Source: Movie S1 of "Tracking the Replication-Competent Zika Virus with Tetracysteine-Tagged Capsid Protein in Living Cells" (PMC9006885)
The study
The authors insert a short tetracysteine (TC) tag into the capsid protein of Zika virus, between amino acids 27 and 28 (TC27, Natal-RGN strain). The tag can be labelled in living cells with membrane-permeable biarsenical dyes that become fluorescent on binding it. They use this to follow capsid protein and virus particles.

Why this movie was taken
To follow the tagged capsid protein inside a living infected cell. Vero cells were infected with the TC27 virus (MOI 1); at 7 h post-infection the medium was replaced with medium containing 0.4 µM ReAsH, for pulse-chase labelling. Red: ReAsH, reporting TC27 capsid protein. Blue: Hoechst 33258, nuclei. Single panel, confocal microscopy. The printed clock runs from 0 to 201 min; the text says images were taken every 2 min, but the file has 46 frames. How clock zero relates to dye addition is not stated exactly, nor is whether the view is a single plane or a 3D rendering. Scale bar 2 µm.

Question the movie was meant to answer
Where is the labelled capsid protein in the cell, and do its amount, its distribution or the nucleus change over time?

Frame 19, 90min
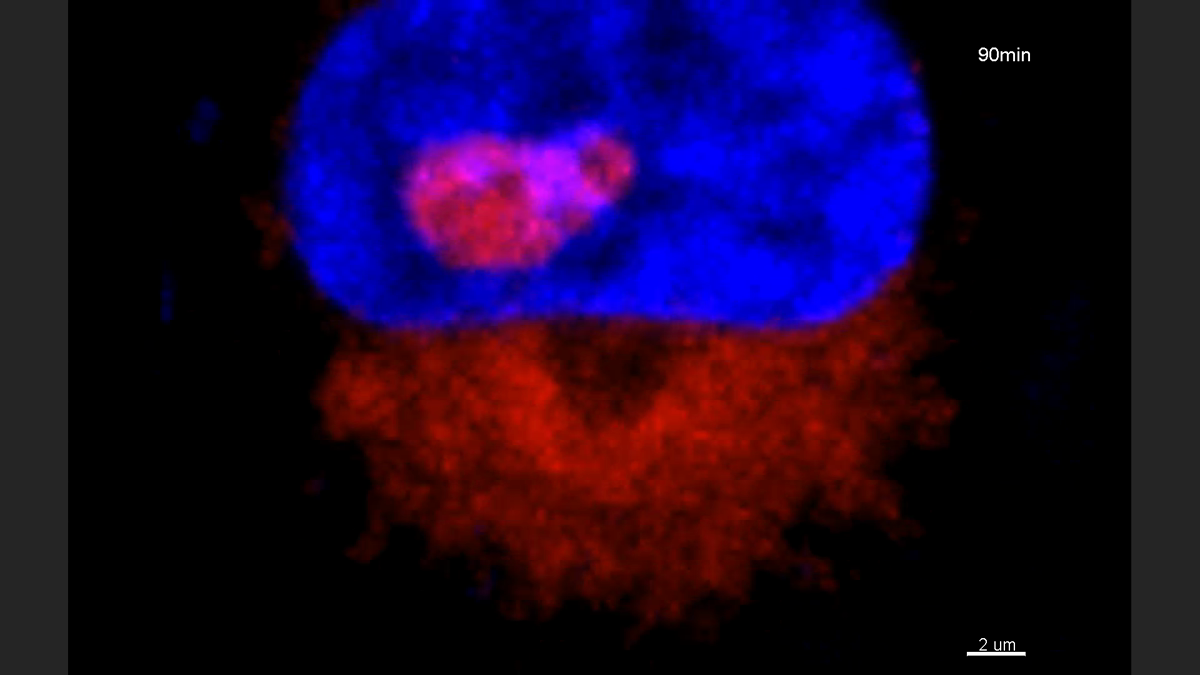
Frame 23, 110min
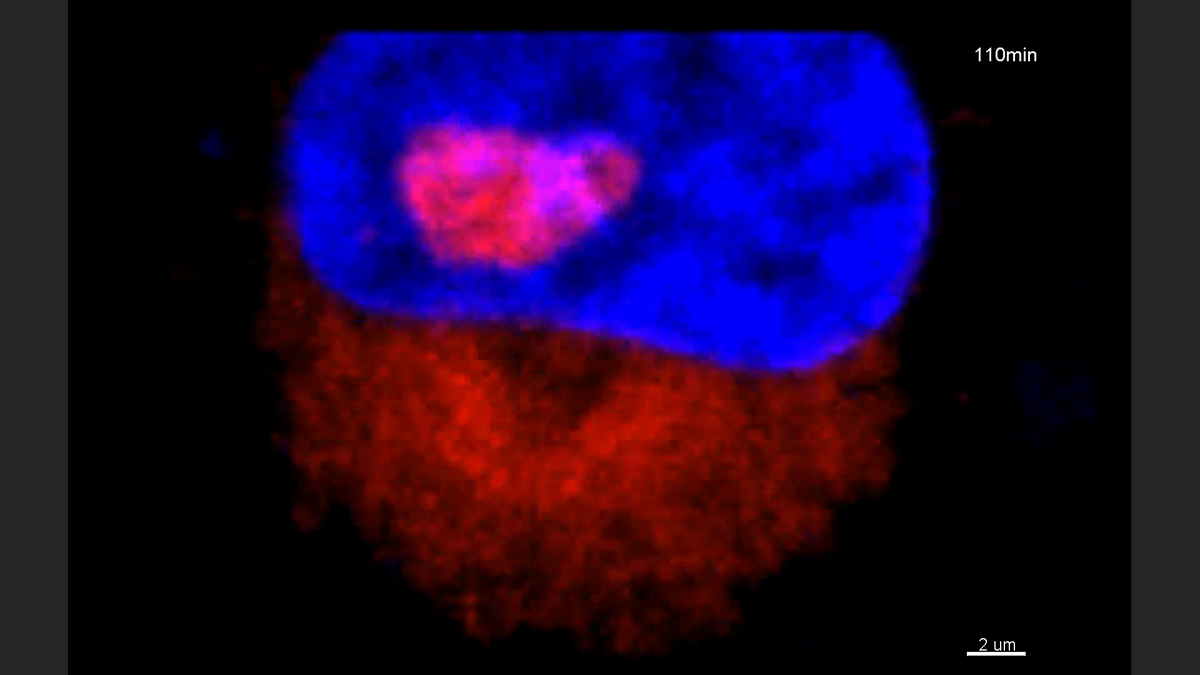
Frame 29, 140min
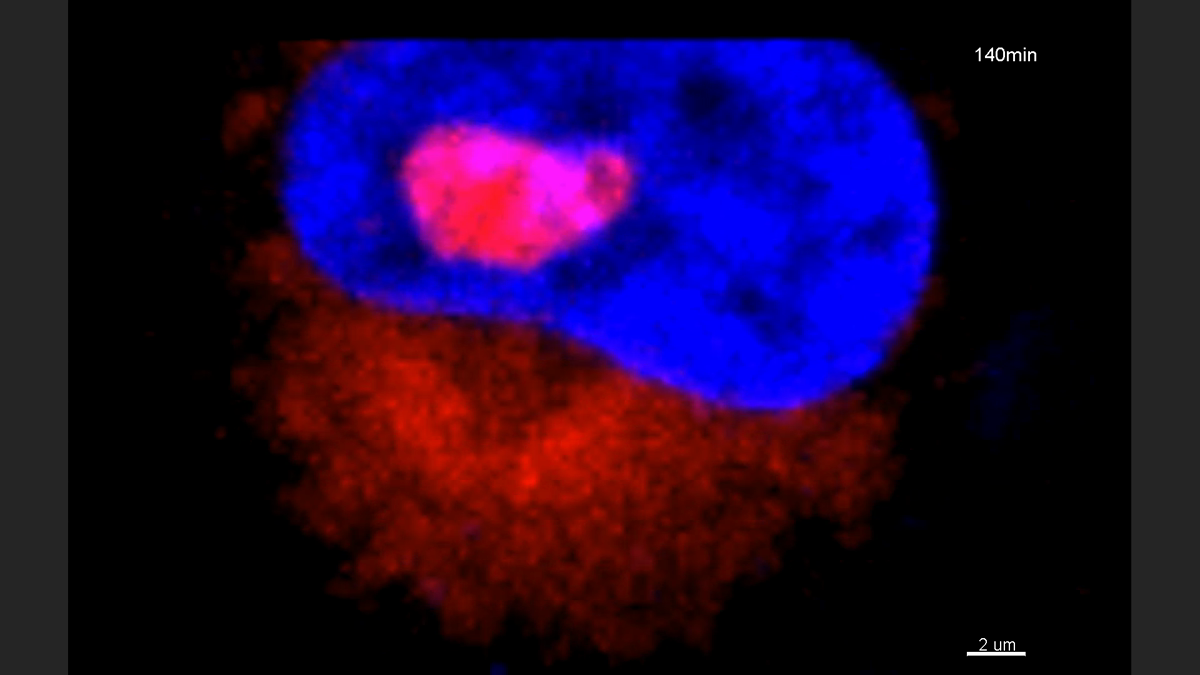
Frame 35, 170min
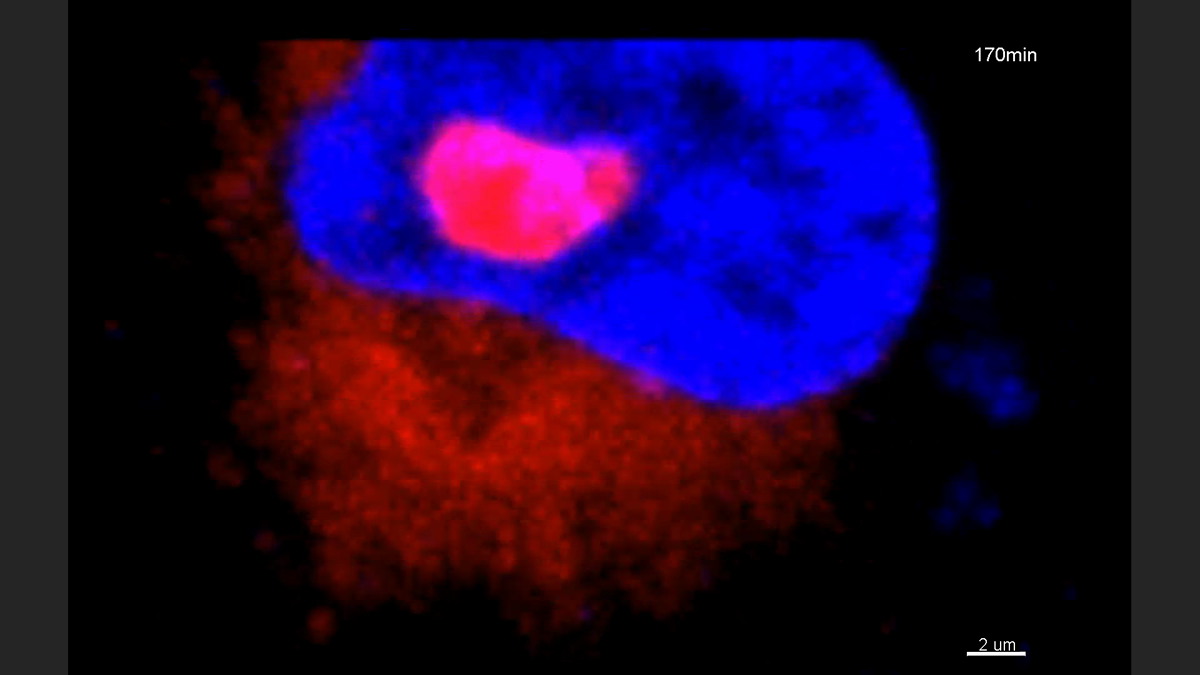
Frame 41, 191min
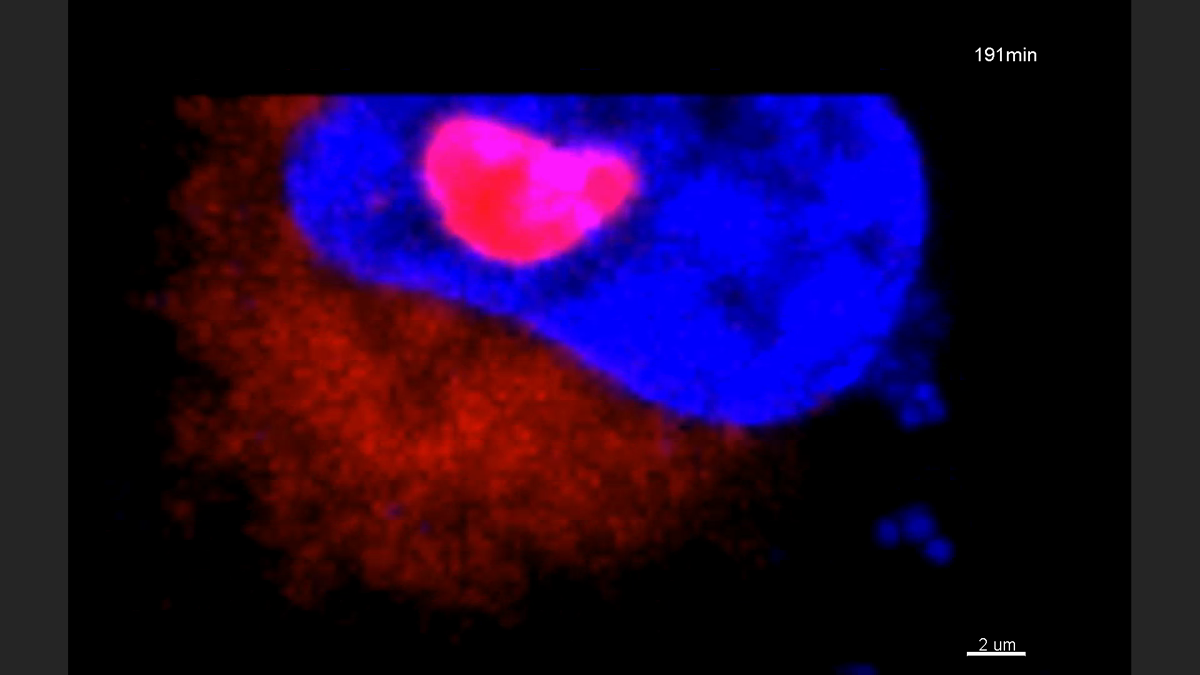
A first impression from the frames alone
Nuclear and cytoplasmic labelled pools part company after about 90 min, as the nucleus starts its main turn. Seen: both pools brighten together until about 90 min. From 90 to 110 min the nucleolus gains about a quarter and the meshwork only a few percent (earlier notes), and the meshwork later dims. One shared dye-entry curve should not give two time courses unless the binding sites or their turnover differ. Inference: capsid may be held in the nucleolus while cytoplasmic capsid turns over, is packaged or leaves; unequal dye access, bleaching or focus could also do it. The divergence overlaps the main nuclear rotation, which raises the suspicion of a changed optical section. Display saturation hides the late nucleolar course.

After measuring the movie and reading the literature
Viral capsid signal outlasts in nucleolus, one cell
In one of one Zika-infected cell in this movie, the dye-labelled viral capsid signal keeps rising in the nucleolus after about 90 minutes while the signal around the nucleus levels off and later fades, but the two had already differed earlier and no other cell available could test the late split.

The tests that would settle the cause (raw unsaturated volumes, mock cells under prolonged ReAsH, a translation block) are not available, and the one prediction I could test failed. What follows is therefore one cell's time course (1 of 1), with its cause untested.

Flavivirus capsid is known to collect in nucleoli as well as in the cytoplasm. In this cell the two pools do part after 90 min. To 105 min, almost free of clipping, the nucleolar core gains 16% and the brightest meshwork 6%; at 110 min, 23% and 7%. Display gamma or black level does not remove this.

They did not, however, brighten together beforehand. The nucleolus led early, the meshwork caught up between 45 and 75 min, and the nucleolus then drew ahead again: ratio 1.65 at 40 min, about 1.2 at 70-90, 1.49 at 120. Ninety minutes is thus a second separation. The nucleus also turned 11 degrees in the first 30 min, as well as 12 degrees from 90 to 125. Width and edge sharpness changed little in the second turn, and step-by-step agreement between turning and ratio is no better than some shifted controls. A focus change is weakened, not excluded.

After 160 min the meshwork loses 22%. The nucleolus is clipped, but its high contour still grows. The meshwork falls twice as fast per minute once frames come every 2 min, and about equally per frame, as light damage would give; the steady nucleolar edge argues against uniform bleaching, while one small nuclear spot, noisily measured, dimmed late. I leave this open.

Import with retention is the simplest reading. It fits summed signal better than proportionality, but not mean intensity, and when fitted to 90 min it under-predicts 110 min, 4108 against 5280.

Movie S2 cannot decide. Its nucleoli clip before its cytoplasm levels off. In usable windows one cell's ratio is flat and the other's rises slowly, and old label shows no clear selective cytoplasmic loss. So 0 of 2 cells show the split, and neither could exclude it.

The paper reports that both signals rise and shows stills in which the contrast is visible, without measuring it (Figs 4 and 5 and the legends opened). The nearest paper opened plots dengue capsid in nucleus and cytoplasm over hours. What remains is a small, unreplicated detail of known nucleolar accumulation.

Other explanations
1. Changed optical section, shape or rotation (about 25%; may contribute to the 95-110 min acceleration). FOR: the rotation overlaps; ratio and rotation steps correlate 0.52 from 45 min, but 2 of 15 circular shifts do as well, so this is weak; nuclear width grew about 100 px in the first 30 min. AGAINST: from 90 to 125 min width only goes from 604 to 620 px and Hoechst edge sharpness stays within 59-72 for the whole movie; the Hoechst pattern shows no jump. Plane or projection is unknown.

2. Unequal dye access, dye depletion or changing dye supply (about 15%; not testable). Dye was left in the medium at 0.4 uM, so label entry and synthesis are mixed. Nonspecific nucleolar dye is disfavoured: no FlAsH in uninfected cells and no ReAsH in wild-type-infected cells in Fig 4A,B; but those used 2.5 uM for 10 min with BAL washes, not prolonged dye.

3. Selective cytoplasmic turnover, packaging or exit as the main cause (about 15%). FOR: late meshwork loss without visible nucleolar loss. AGAINST: in S2, top cell, old green label fell 14% in cytoplasm and 12% in the unclipped nucleolus from 10 to 60 min; in the bottom cell absolute losses were equal (95 to 81 and 247 to 234, nucleolus clipped).

For the LATE FADE only, as a separate question: exposure bleaching is about 40% likely as a main part. FOR: after 185 min the printed spacing shortens from 5 to 2 min; decline per minute doubles (0.50 +/- 0.04 to 1.01 +/- 0.14 %) and per frame is similar (2.5 +/- 0.2 v 2.0 +/- 0.3 %). AGAINST: the nucleolar contour does not recede, and an accelerating biological loss would look alike. Bleaching alone does not explain 90-110 min, when both pools rise.

Rejected for 90-105 min: gamma, black level and saturation.

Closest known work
NEAREST, opened: PMC7260208. Live dengue C-mCherry: nucleolar accumulation from 2 h after RNA transfection, nuclear and cytoplasmic intensity plotted from 1.5 to 5.5 h (its Fig 2; text and legend read, figure not viewable here), slower mobility in the nucleus. Same: live flavivirus capsid filling both pools over hours. Different: dengue, mCherry, BHK cells. Left as new: only the post-plateau split in one ZIKV cell, and I cannot say whether the dengue plot contains one.
PMC8709865 (opened): dengue capsid crosses the nuclear envelope both ways in ms; import favoured in 60% of measurements with a favoured direction; no hour-scale pool comparison in passages read. It cites Tiwary and Cecilia 2017 on kinetics of dengue capsid with the nucleolar granular component: title only, not opened, could anticipate this.
PMC11926096 (opened): dengue capsid nuclear/cytoplasmic ratio under metformin; localisation assays with drug treatment.
PMC7168633 (opened): review; nucleolar capsid in ZIKV, DENV, WNV and JEV.
PMC5715299 (opened): FlAsH pulse label of influenza NS1; label may persist where first seen.
Abstract only: PMC5709411 (ZIKV capsid in nucleoli), PMC8545122 (HBV core fills then vacates the nucleolus).

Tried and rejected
Straight-line scaling of nucleolus to meshwork: worse than import on sums, equal on means; import fitted to 0-90 min fails to predict 110 min. My first description of S2 ratios as flat was wrong: one cell is flat late, one rises, the top cell jumps early. Rotation-ratio correlation: not distinguishable from shifted controls. Gamma and black level: rejected for 90-105 min. Meshwork texture tracking to check the clock: uninformative, correlations 0.15-0.44. First S2 segmentation mis-assigned frame 1 and was replaced (a check by). A small red nuclear spot as late unsaturated reference: noisy and box-dependent; in one box it even dimmed after 175 min, which would go against selective nuclear retention, so it is reported but not used.

